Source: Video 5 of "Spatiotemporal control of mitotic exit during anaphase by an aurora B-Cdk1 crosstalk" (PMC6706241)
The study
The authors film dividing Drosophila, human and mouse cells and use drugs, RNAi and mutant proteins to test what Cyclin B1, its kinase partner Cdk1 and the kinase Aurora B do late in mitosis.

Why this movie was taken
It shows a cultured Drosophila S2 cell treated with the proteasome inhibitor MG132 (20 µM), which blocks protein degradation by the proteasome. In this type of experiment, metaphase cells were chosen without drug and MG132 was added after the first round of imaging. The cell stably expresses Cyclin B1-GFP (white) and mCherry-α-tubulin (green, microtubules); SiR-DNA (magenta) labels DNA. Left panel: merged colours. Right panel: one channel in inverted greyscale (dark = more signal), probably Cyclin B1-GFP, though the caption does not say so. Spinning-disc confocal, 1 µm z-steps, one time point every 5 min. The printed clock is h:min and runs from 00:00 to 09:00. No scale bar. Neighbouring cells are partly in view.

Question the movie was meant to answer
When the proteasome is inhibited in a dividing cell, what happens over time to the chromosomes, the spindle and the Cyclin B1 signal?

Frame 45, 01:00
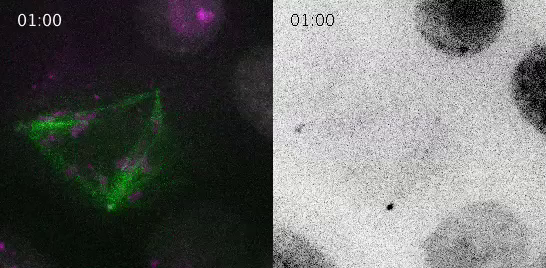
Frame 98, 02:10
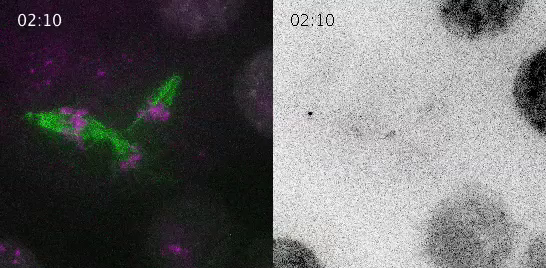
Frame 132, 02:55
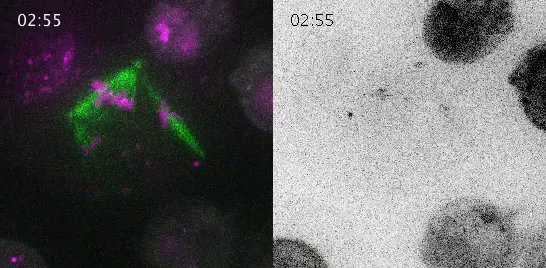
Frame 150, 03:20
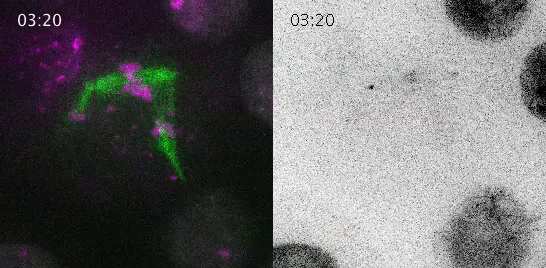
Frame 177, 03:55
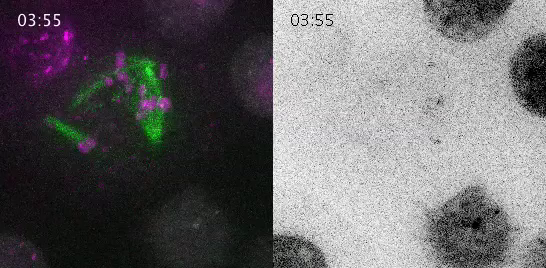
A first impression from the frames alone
Chromosomes that had separated in anaphase re-form a central plate and hold it for about four hours. The chromosomes split into two groups at 00:20-00:25, scatter, and are gathered into one plate by about 04:20 that lasts to about 08:00. Sister chromatids cannot readily be rejoined once cohesin is cut, so ordinary tension between paired sisters should be missing for most of them. I infer that merotelic attachments, chromokinesin pushing and bridging microtubules hold single chromatids midway. The steadiness is striking, because Aurora B would be expected to keep destabilising tensionless attachments. Reversal itself occurs in another MG132-arrested cell of this study; how long balance can last without pairs is the open point.

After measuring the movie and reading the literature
Separated chromosomes regroup into a lasting central plate
In two filmed fly cells with protein breakdown blocked, chromosomes that had already been pulled apart gathered again at the middle of one rebuilt spindle and stayed there for more than four hours, which the authors already describe as cells reverting to a metaphase-like state.

What cannot be tested comes first: no movie marks kinetochores, cohesin or motors, so the proposed mechanism, and even the absence of paired sisters in the late plate, remains open.

The event itself is real. In Video 5 the chromosomes separate at 00:20-00:25, then scatter along a three-cornered and later chain-like array of microtubule bundles carrying small DNA groups. Between 03:45 and 04:20 the bundles merge into one short bipolar spindle and the DNA becomes one plate. DNA spread along the spindle axis falls from 46 px in anaphase to 6.7 px, and 95% of the signal lies in the central 30% of the spindle, against 6% in anaphase. The plate is present at 45 of 45 time points from 04:20 to 08:00 and 10 of 11 after that, the exception being a likely segmentation error, so it lasts at least 4 h 40 min. Small pieces stray from it after 08:15, its thickness varies from 4.6 to 13.3 px, and the spindle is shorter than in metaphase. It cannot be called tighter than the first plate, because Cyclin B1-GFP adds to the DNA measure in metaphase. The plate stays across the spindle as this turns, against a viewing-angle artefact.

A lasting plate re-formed in 2 of 3 S2 movies. In Video 7, with an Aurora B inhibitor added at 01:20, it appeared by about 03:05 and held until about 07:50, before the chromatin collapsed into compact masses. In that one cell no escape from active Aurora B was needed, if the drug worked. Video 9 left mitosis minutes after Cdk1 inhibition, before a plate could be expected. Human cells, sampled but not measured, kept two sets with at most passing plate-like arrangements.

The simplest account is that surviving Cyclin B1-Cdk1 keeps a prometaphase-like state after separase has acted. It fits the Cyclin B1 plateau in Fig. 3e and published evidence that high Cdk1 after cohesin loss returns the system to such a state. Against easy realignment, human cells that lose cohesion unevenly stay scattered, which leaves partial cohesion here as a live rival.

The source paper reports the finding: cells 'often' revert 'to a metaphase-like state', named mitotic reversal, citing this video, and Fig. 3a shows the plate at 06:00. Only the measured persistence is added. Markers for kinetochores and Rad21 would be needed to go further. Score low.

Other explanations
1) Some sisters stay joined (partial separase action) and biorient again, giving ordinary tension. For: drug enters slowly and anaphase began in its presence; in human cells held in metaphase, cohesion is lost unevenly and pairs remain at the equator. Against: two well-parted sets at 00:25, 6% of DNA in the middle. Not resolved: single versus paired chromatids. About 15-20% as main cause. 2) Cohesion fatigue rather than anaphase. Against: concerted separation about 20 min into the film; about 5-7%. 3) Projection or focus artefact. Against: in-plane rotation, repeat in Video 7; under 3%. The DNA sum helps less because of dye loading. 4) Chromatin clumped and passively held. Against: plate stays perpendicular to a turning spindle. For: in Video 7 the chromatin ends in compact masses and balls (08:05-10:00). About 10%.

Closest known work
Nearest: PMC6706241 (source, opened): same cell, same event, named mitotic reversal. Left as new: only the measured persistence and geometry. PMC3969274 (Rattani 2014, opened): with high Cdk1 and active separase, cohesin-free chromatids reactivate the checkpoint and the model reverts to a prometaphase-like state; mouse oocytes and embryos, no multi-hour plate in passages read. PMC3149067 (opened): human cells held in metaphase, including by MG132, lose cohesion and scatter; single chromatids regain Mad1 and the scattered state persists, which is the opposite direction and partly against easy realignment. PMC8595645 (opened): cites Parry 2003 and Su 2016 for aberrant anaphase movements with non-degradable Cyclin B. PMC6993828 (opened): review citing Rattani and Vazquez-Novelle. Not opened, leads only: Vazquez-Novelle 2014 (PMC3969148), Parry 2003, Potapova 2006, Clijsters 2014, mitosis with unreplicated genomes (memory).

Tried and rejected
Spliced or frozen frames: none. Plate ending at 08:00: rejected, it continues to 09:00 with small stray pieces. 'Tighter than the original metaphase': withdrawn, Cyclin B1-GFP contaminates the metaphase DNA measure. DNA sum as proof of full gathering: weakened by dye loading. Human cells not settling: narrowed to sampled, unmeasured frames. Positive control of the measure: it detects visible separation (central fraction 0.06 in Video 5, 0.14 in Video 7). Counting single or paired chromatids: impossible at this resolution. Right-panel signal at spindle versus background patch: 97 vs 53 at 00:15, 59 vs 53 late scatter, 67-70 vs 53-54 in plate; weak and possibly bleed-through or haze, so no claim of Cyclin B1 recovery.

